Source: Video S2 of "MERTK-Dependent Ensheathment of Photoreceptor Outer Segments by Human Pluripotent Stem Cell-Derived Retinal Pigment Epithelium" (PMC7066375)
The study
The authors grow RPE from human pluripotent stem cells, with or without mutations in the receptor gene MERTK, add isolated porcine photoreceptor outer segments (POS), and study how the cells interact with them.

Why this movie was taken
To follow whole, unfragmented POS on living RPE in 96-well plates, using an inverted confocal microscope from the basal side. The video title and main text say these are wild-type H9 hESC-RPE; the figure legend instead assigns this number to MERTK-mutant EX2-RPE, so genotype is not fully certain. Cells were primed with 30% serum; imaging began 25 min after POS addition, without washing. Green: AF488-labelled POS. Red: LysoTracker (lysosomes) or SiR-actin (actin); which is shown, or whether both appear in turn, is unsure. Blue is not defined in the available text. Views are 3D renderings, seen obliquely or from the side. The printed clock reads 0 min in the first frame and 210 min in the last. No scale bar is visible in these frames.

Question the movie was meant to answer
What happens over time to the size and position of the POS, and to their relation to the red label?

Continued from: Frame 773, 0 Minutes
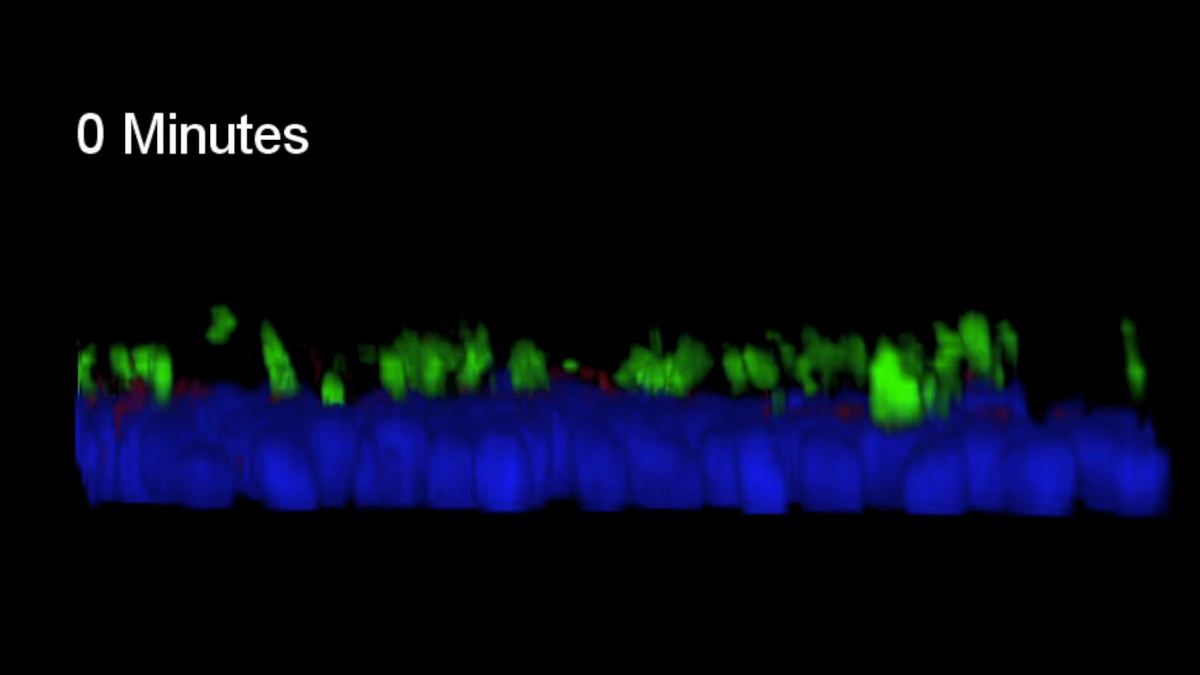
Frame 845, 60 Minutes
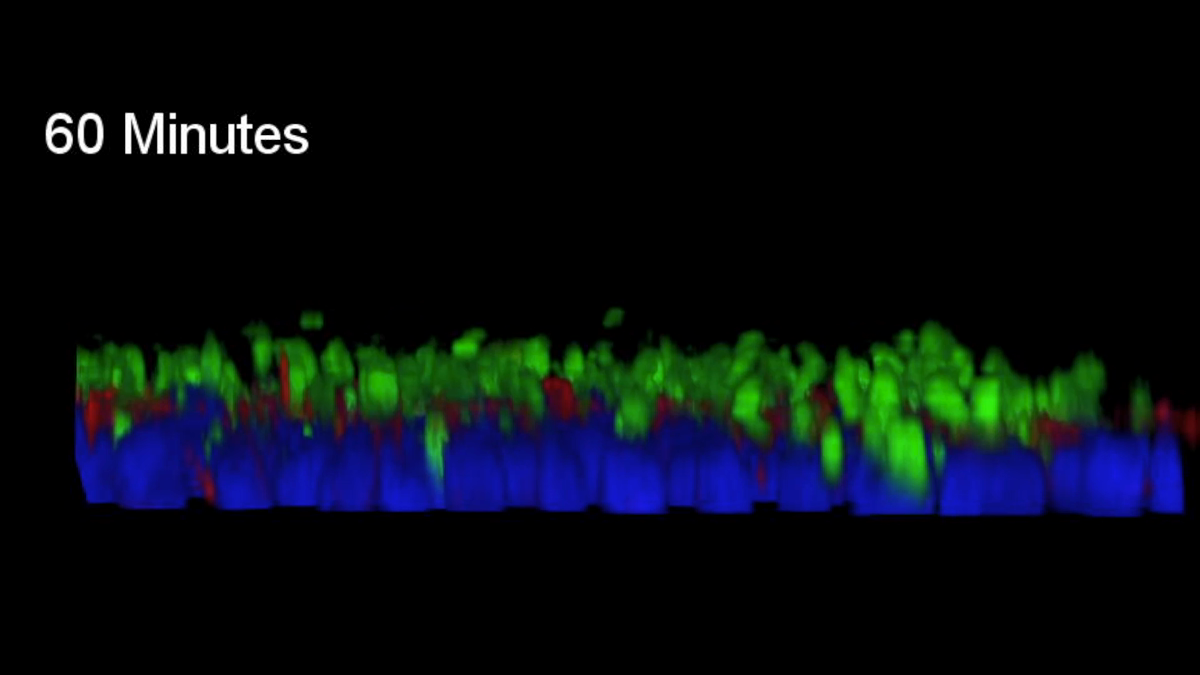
The RPE now draws or admits some cargo well below its apical surface while most outer segments pile up above it. Arriving POS fill nearly all the bare apical stretches by 40 minutes. The bright clump that barely dipped into the nuclear layer extends downward from 20 minutes and nears the base of the nuclei by 50, still joined to the pile above. A narrow POS beside it sits among the nuclei from 30 minutes, and another near mid-sheet lengthens into a thin downward streak.

This stepwise deepening, with nuclear signal still strong, weakens my unmasking explanation. It also corrects my view that mainly small fragments go deep, since a bulky clump does too. Engulfment could explain it, but the clump's tapered tip lies beside a gap between nuclei, so cargo slipping into a cleft fits as well, and slight sheet drift may contribute.

Apical actin becomes more continuous and some lateral strands appear, but none encircles the deep POS.

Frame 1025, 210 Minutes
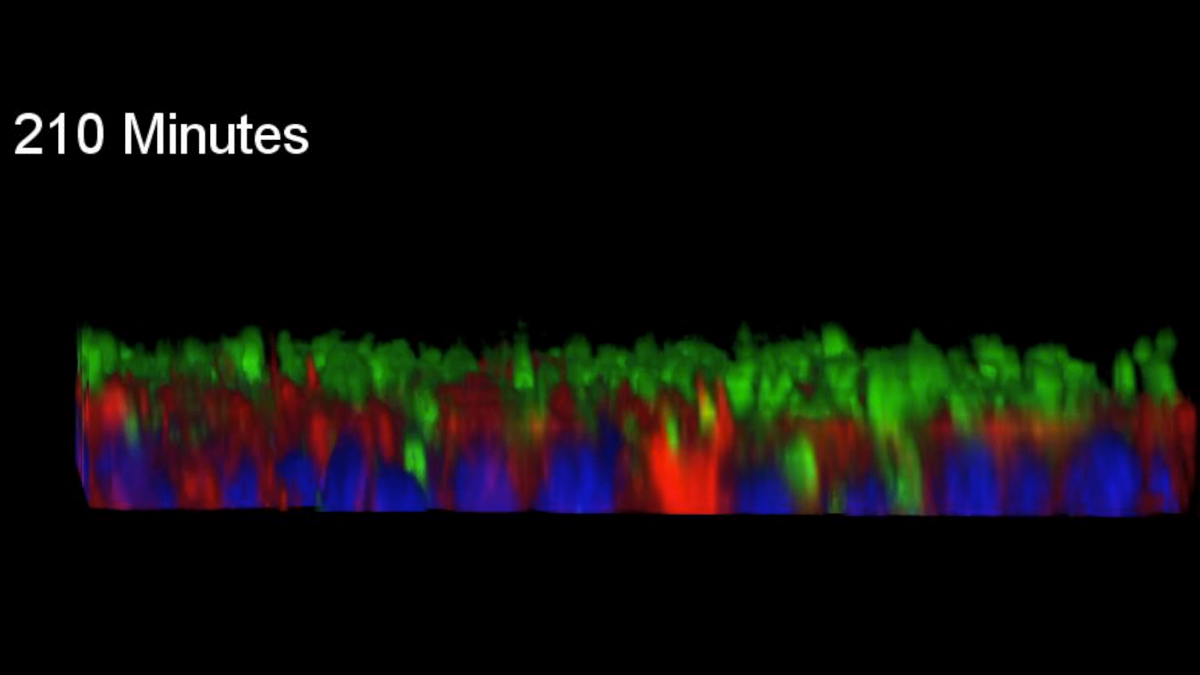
The RPE carries some cargo deeper and reduces it to slimmer pieces, under a persistent apical pile that flattens slightly. A rounded POS near mid-sheet stays at the apical border until 135 minutes, stretches down beside the nuclei by 160, then thins and is no longer distinct by 210. The bulky deep clump similarly gives way to narrow streaks and small pieces. Fragmentation during uptake fits, but so does cargo shifting within clefts. The brightest nuclei dim only by about 14%, and actin covers much of the area they lose, so unmasking probably explains few of the late deep pieces.

Actin strengthens apically and laterally, and one cell-sized column appears between nuclei by 110 minutes, widening into a two-pronged goblet by 160. Small POS lie between or against its prongs by 185 to 210, some overlapping actin. This qualifies my "no cups": it is cup-shaped, but far wider than those pieces. The earlier basal view shows a matching actin-bright body at the very edge of the imaged field from about 110 minutes, so the goblet may be a cell seen in section where the volume ends, its prongs being lateral cortex. A contracting or damaged cell taking up extra SiR-actin is as plausible as engulfment, and its growth precedes the visible POS there.

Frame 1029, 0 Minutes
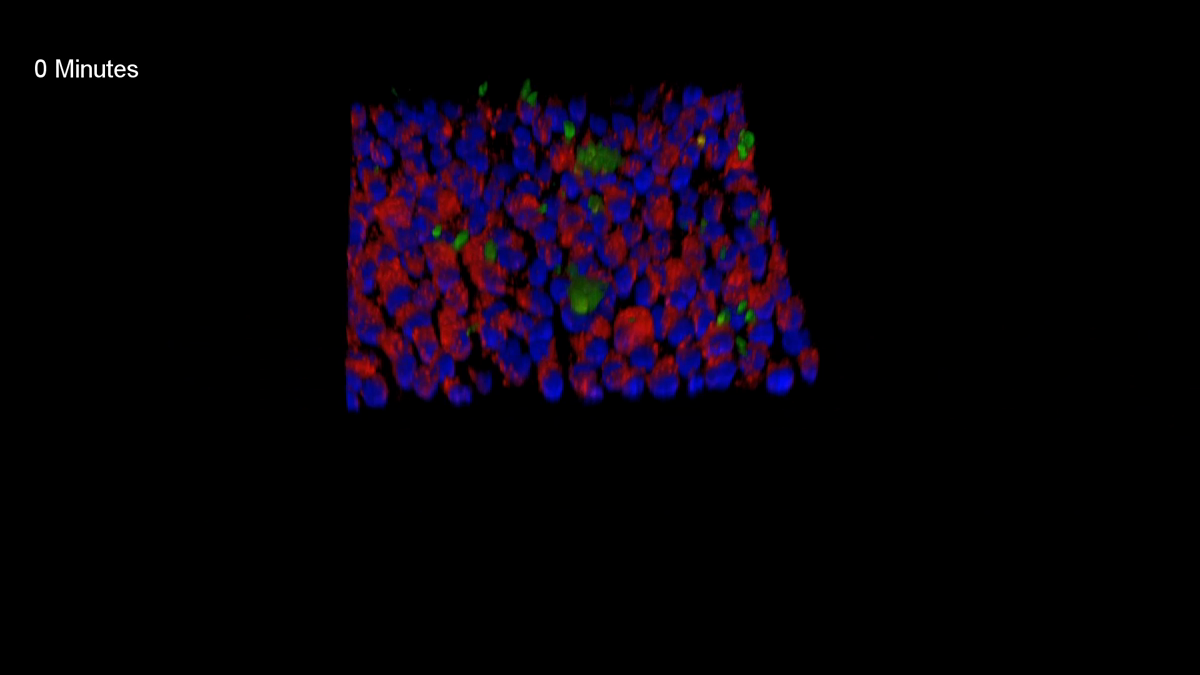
The RPE now shows a different compartment: the label fills much of each cell body beside and around the nuclei as coarse granules, not the strands and cell outlines seen with actin. That pattern fits LysoTracker in acidic lysosomes and endosomes, so this is probably a separate preparation. I therefore restrict my earlier conclusion that the label is actin to the preceding views, and this switch says nothing about cargo being shed.

The cells already hold a large acidic pool 25 minutes after POS addition, before most carry visible cargo, so it is probably their resting degradative system. Its amount varies between cells, and one swollen-looking cell is almost filled.

POS are sparse. Most lie singly or in small groups with little lysosomal overlap, though one small piece near the far edge shares the signal. Two diffuse bodies as large as nuclei could be POS clumps or damaged cells taking up dye. Overlap in this oblique view does not prove delivery to lysosomes.

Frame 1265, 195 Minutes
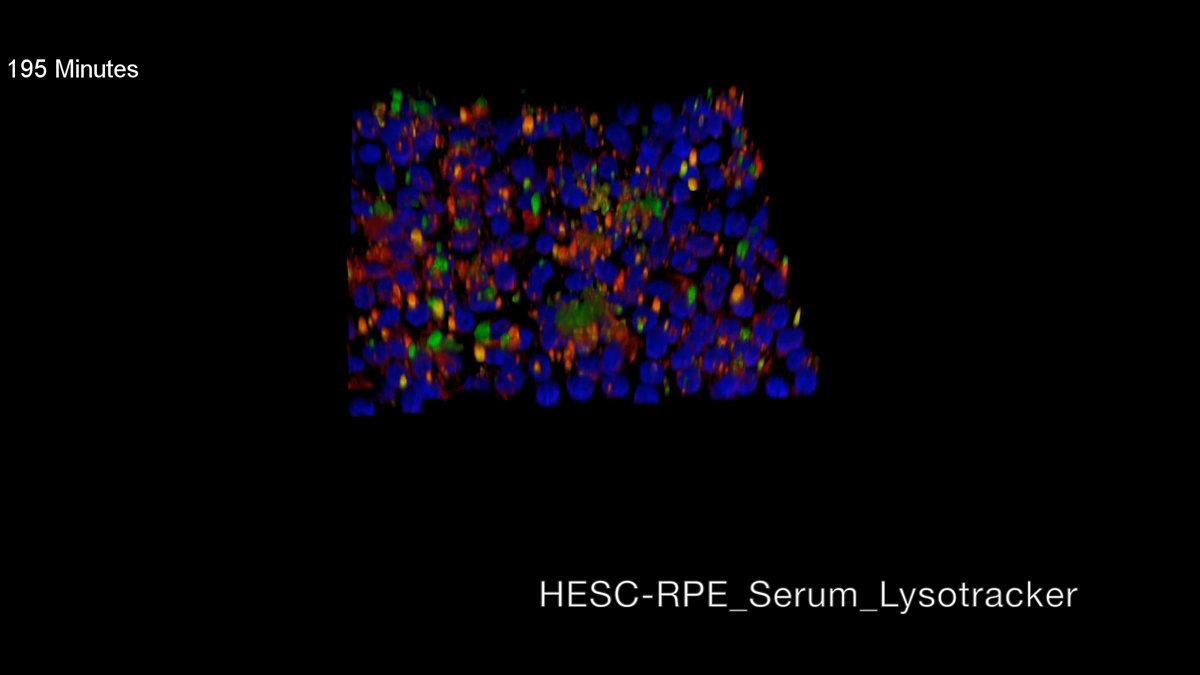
The RPE is probably moving outer-segment material into acidic compartments, and the caption now confirms LysoTracker. Its broad granular signal falls sharply by 30 minutes, while compact spots carrying both labels appear. They first cluster beside the farther diffuse body and crowd there by 65 minutes. That body shrinks by 95 and is no longer distinct by 160, leaving double-labelled granules around the nearby nuclei, as expected if neighbouring cells take a POS clump apart. Across the sheet, larger double-labelled POS become common by 95 to 130 minutes and change more slowly afterwards. Small granules beside nuclei fit phagolysosomes holding fragments.

Other POS stay LysoTracker-poor at 195 minutes, so delivery is incomplete or still under way. The nearer diffuse body persists with double-labelled granules along one side, perhaps neighbours taking up its debris.

The early loss is too widespread to follow cargo contact and could be bleaching, dye redistribution or reduced acidity, so my "resting degradative pool" was too firm. LysoTracker could also stick to membrane-rich POS outside cells, especially chunky ones, so overlap alone does not prove lysosomal fusion.

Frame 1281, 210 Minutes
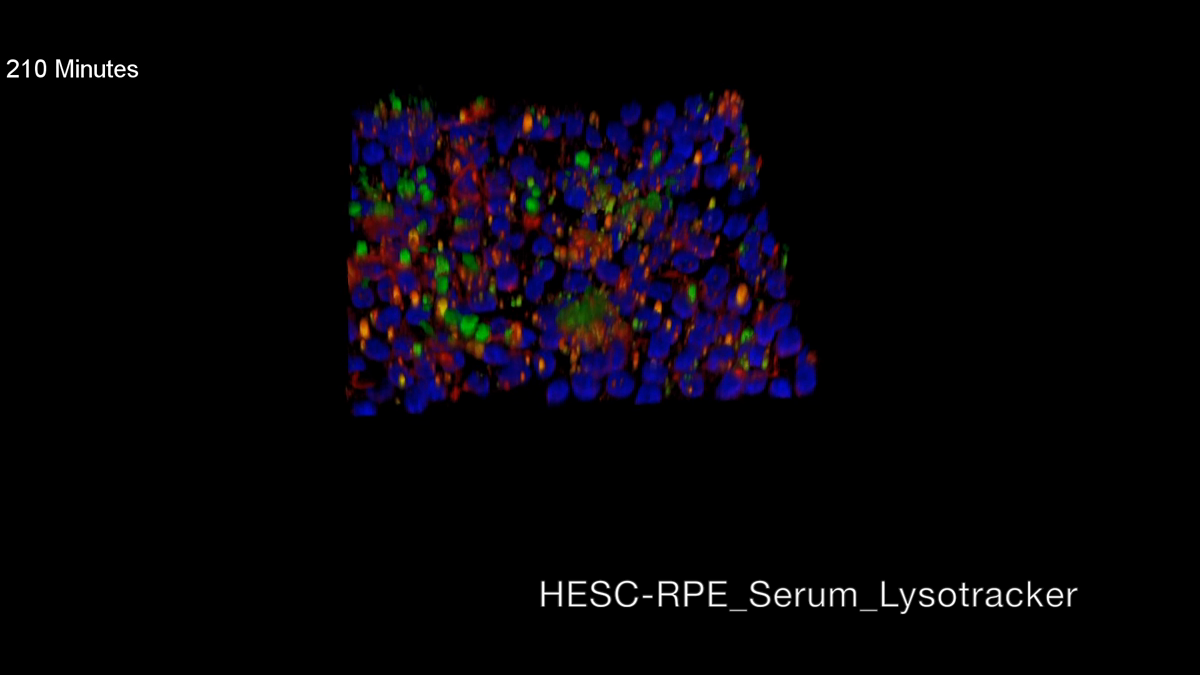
The RPE's double-labelled granules mostly persist, but a second, LysoTracker-poor population of outer segments comes into view. The 200-minute picture repeats the 195-minute one, so the change may have spread over ten minutes and be less sudden than it looks. By 205, rounded, chunky POS appear in several places across one half of the sheet, while a group of double-labelled POS toward the far opposite side largely disappears. Many nuclei change outline at the same step, so the imaged depth probably shifted, exposing more cargo above the cells; a late wave of loose POS settling is the alternative. Sudden loss of acidity is unlikely, because these bodies do not replace double-labelled ones in place.

Several newcomers regroup by 210, one cluster near the front becoming a short chain, as weakly held surface POS would. Their low LysoTracker signal argues against the dye rapidly sticking to any outer segment, modestly strengthening acidic delivery for the double-labelled ones. Slow staining remains possible. The nearer diffuse body persists, while granules mark the place of the farther one, and much cargo is still unprocessed at the end.

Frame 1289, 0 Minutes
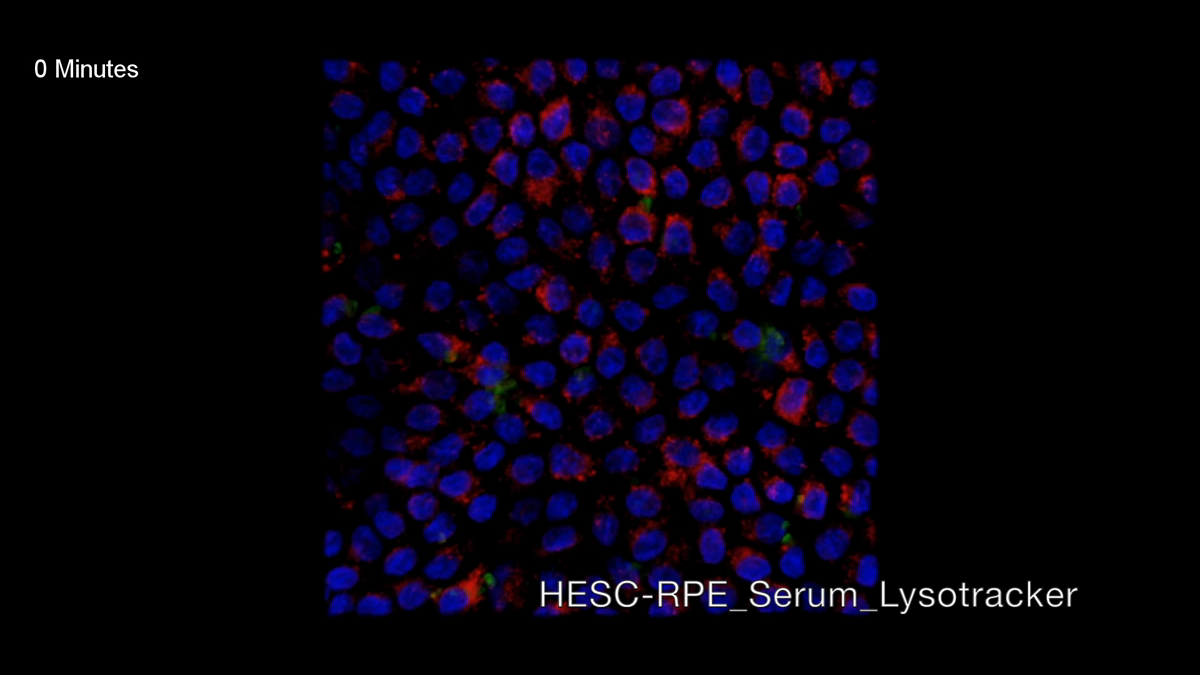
The clock has restarted, so the RPE has not emptied its cargo; we see the starting state again, now face-on and probably from the basal side. The cells already hold acidic organelles, presumably lysosomes and late endosomes, as fine LysoTracker granules hugging the nuclei, often heaped on one side. Such clustering probably reflects microtubule-based transport toward the cell centre. Much of the space between nuclei is unlabelled, so my earlier impression that the label fills much of each cell body was partly due to oblique overlap. Amounts differ widely between neighbours, and in one cell the label covers even the nucleus, perhaps from stress or heavy dye uptake.

POS are few and dim, mostly lying beside nuclei. An irregular cluster and a hazy, nucleus-sized patch may be the two diffuse bodies seen earlier. Only small spots share LysoTracker signal, even where POS touch lysosome-rich areas, so little cargo seems acidified yet, although POS on the far, apical side may be hidden.

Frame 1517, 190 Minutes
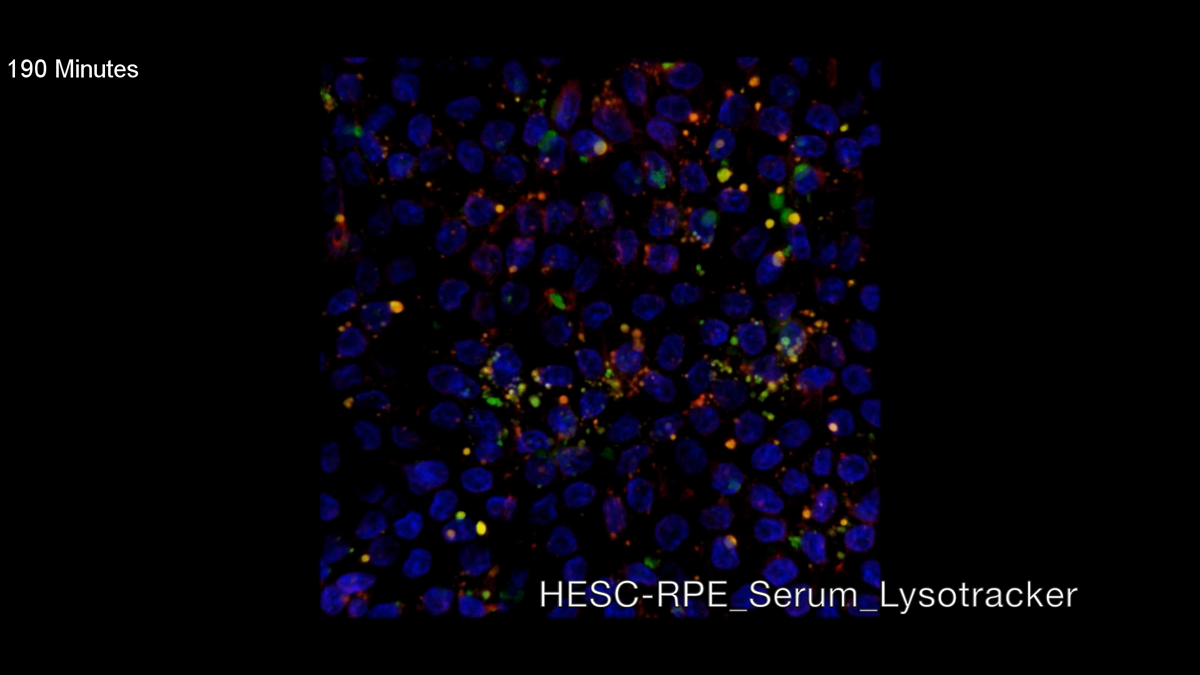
The RPE is most likely breaking outer segments into small pieces and acidifying them beside its nuclei. By 35 minutes the irregular POS cluster has given way to double-labelled granules around a few neighbouring nuclei. Its place matches the farther diffuse body of the oblique view, so this is probably the basal side of the same clump being taken apart, seen here before its apical part goes. Granules also gather beside the hazy, nucleus-sized patch, then both groups spread mainly until about 125 minutes. Their perinuclear placement fits phagolysosomes.

Some cargo acquires LysoTracker in place. To one side of the sheet, one rounded POS carries almost only AF488 at 55 minutes and both labels by 65. A POS beside the next nucleus stays LysoTracker-poor until about 80, stretching into a beaded row from 65, and is double-labelled by 100. Neighbours switching at different times support phagosome maturation over dye simply soaking into surface POS, though slow dye entry remains possible. The first body stays large, so acidification need not await fragmentation.

The original lysosomal granules fade by 30 minutes even where no POS lie, again favouring bleaching or dye loss. Late granules near the hazy patch look finer and less LysoTracker-rich, perhaps from continued processing, falling acidity or bleaching.

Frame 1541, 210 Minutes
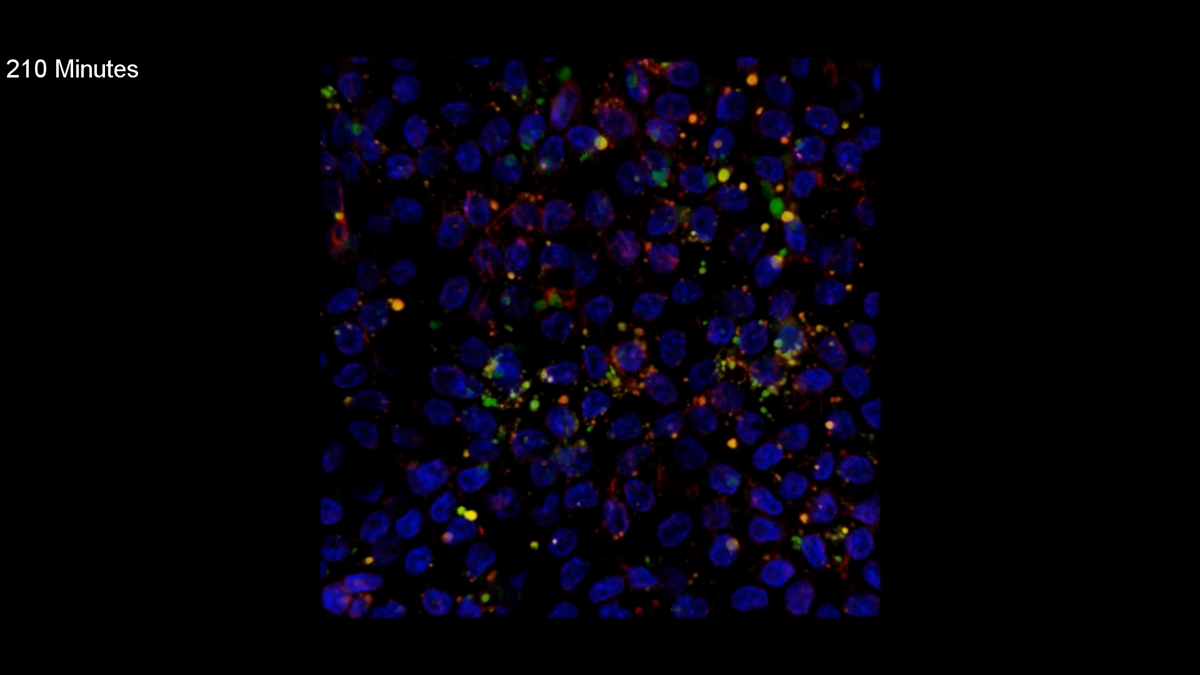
The RPE keeps its perinuclear, double-labelled granules to the end, so most captured material is being retained, not visibly cleared. The granule groups around the hazy patch and the neighbouring nuclei shuffle over short distances but hold together, as expected of phagolysosomes confined near the cell centre. One large double-labelled body to one side of the sheet moves against a smaller, more AF488-rich POS by 210. Transport toward another phagosome could explain this, but contact is not fusion, and two surface POS could also be nudged together.

At 205 minutes several rounded, LysoTracker-poor POS appear among nuclei in one half of the sheet, matching the step seen obliquely. Nuclei there also change outline, again favouring a shift in imaged depth over sudden uptake. A bright double-labelled body beside another nucleus dims in both labels, so it more likely left the plane than lost acidity. Acidified and apparently unacidified cargo therefore coexist at the end, and digestion is still incomplete.

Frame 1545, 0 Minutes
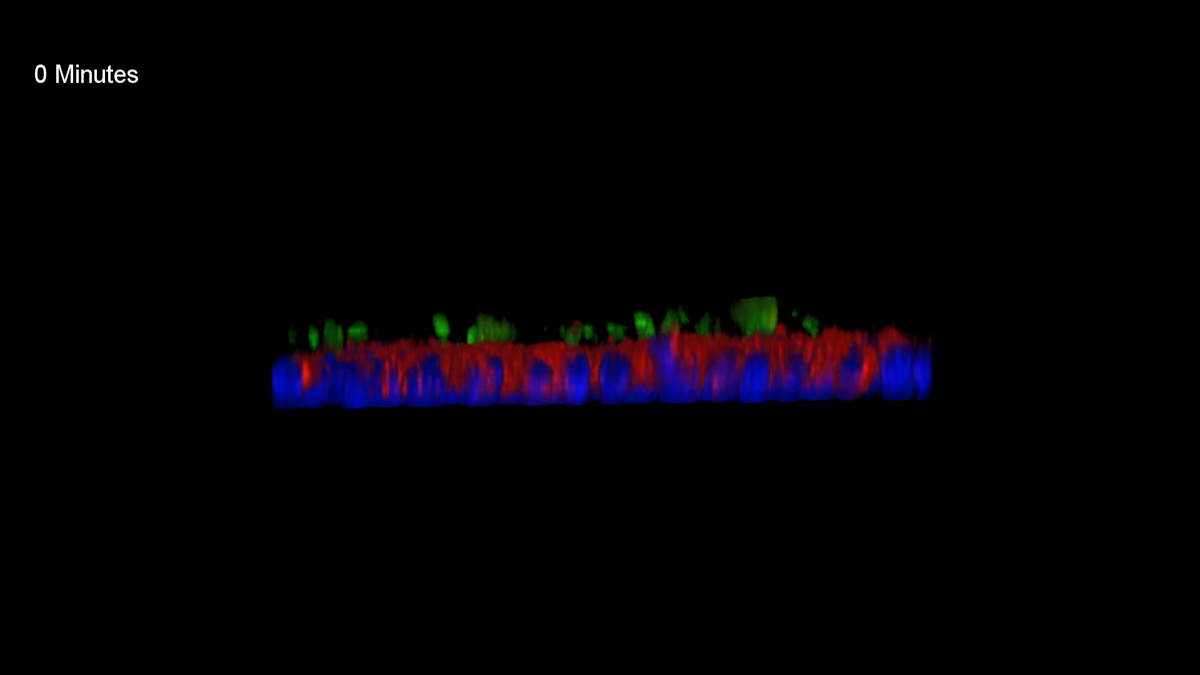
The clock has restarted, so no cargo has been cleared, and this side view shows that the RPE begins with its degradative compartment and its cargo in separate layers. LysoTracker fills the cytoplasm above and between the basally placed nuclei, as expected of a polarized RPE whose lysosomes lie ready on the apical side. This corrects my face-on reading: the pool looked sparse and perinuclear there probably because that view missed much of the apical cytoplasm, although projection through many cells exaggerates its continuity here. Bright columns between some nuclei are probably dye-rich cells.

Nearly all POS stand on or just above this layer, some touching it, with none clearly at nuclear depth. The small LysoTracker signal among them could be dye on surface cargo. A large, hazy body also sits above the sheet, so it is more likely a POS clump or shed cell debris than a damaged cell within the monolayer. Little cargo has visibly entered yet, but strong LysoTracker signal could hide small internalized pieces.

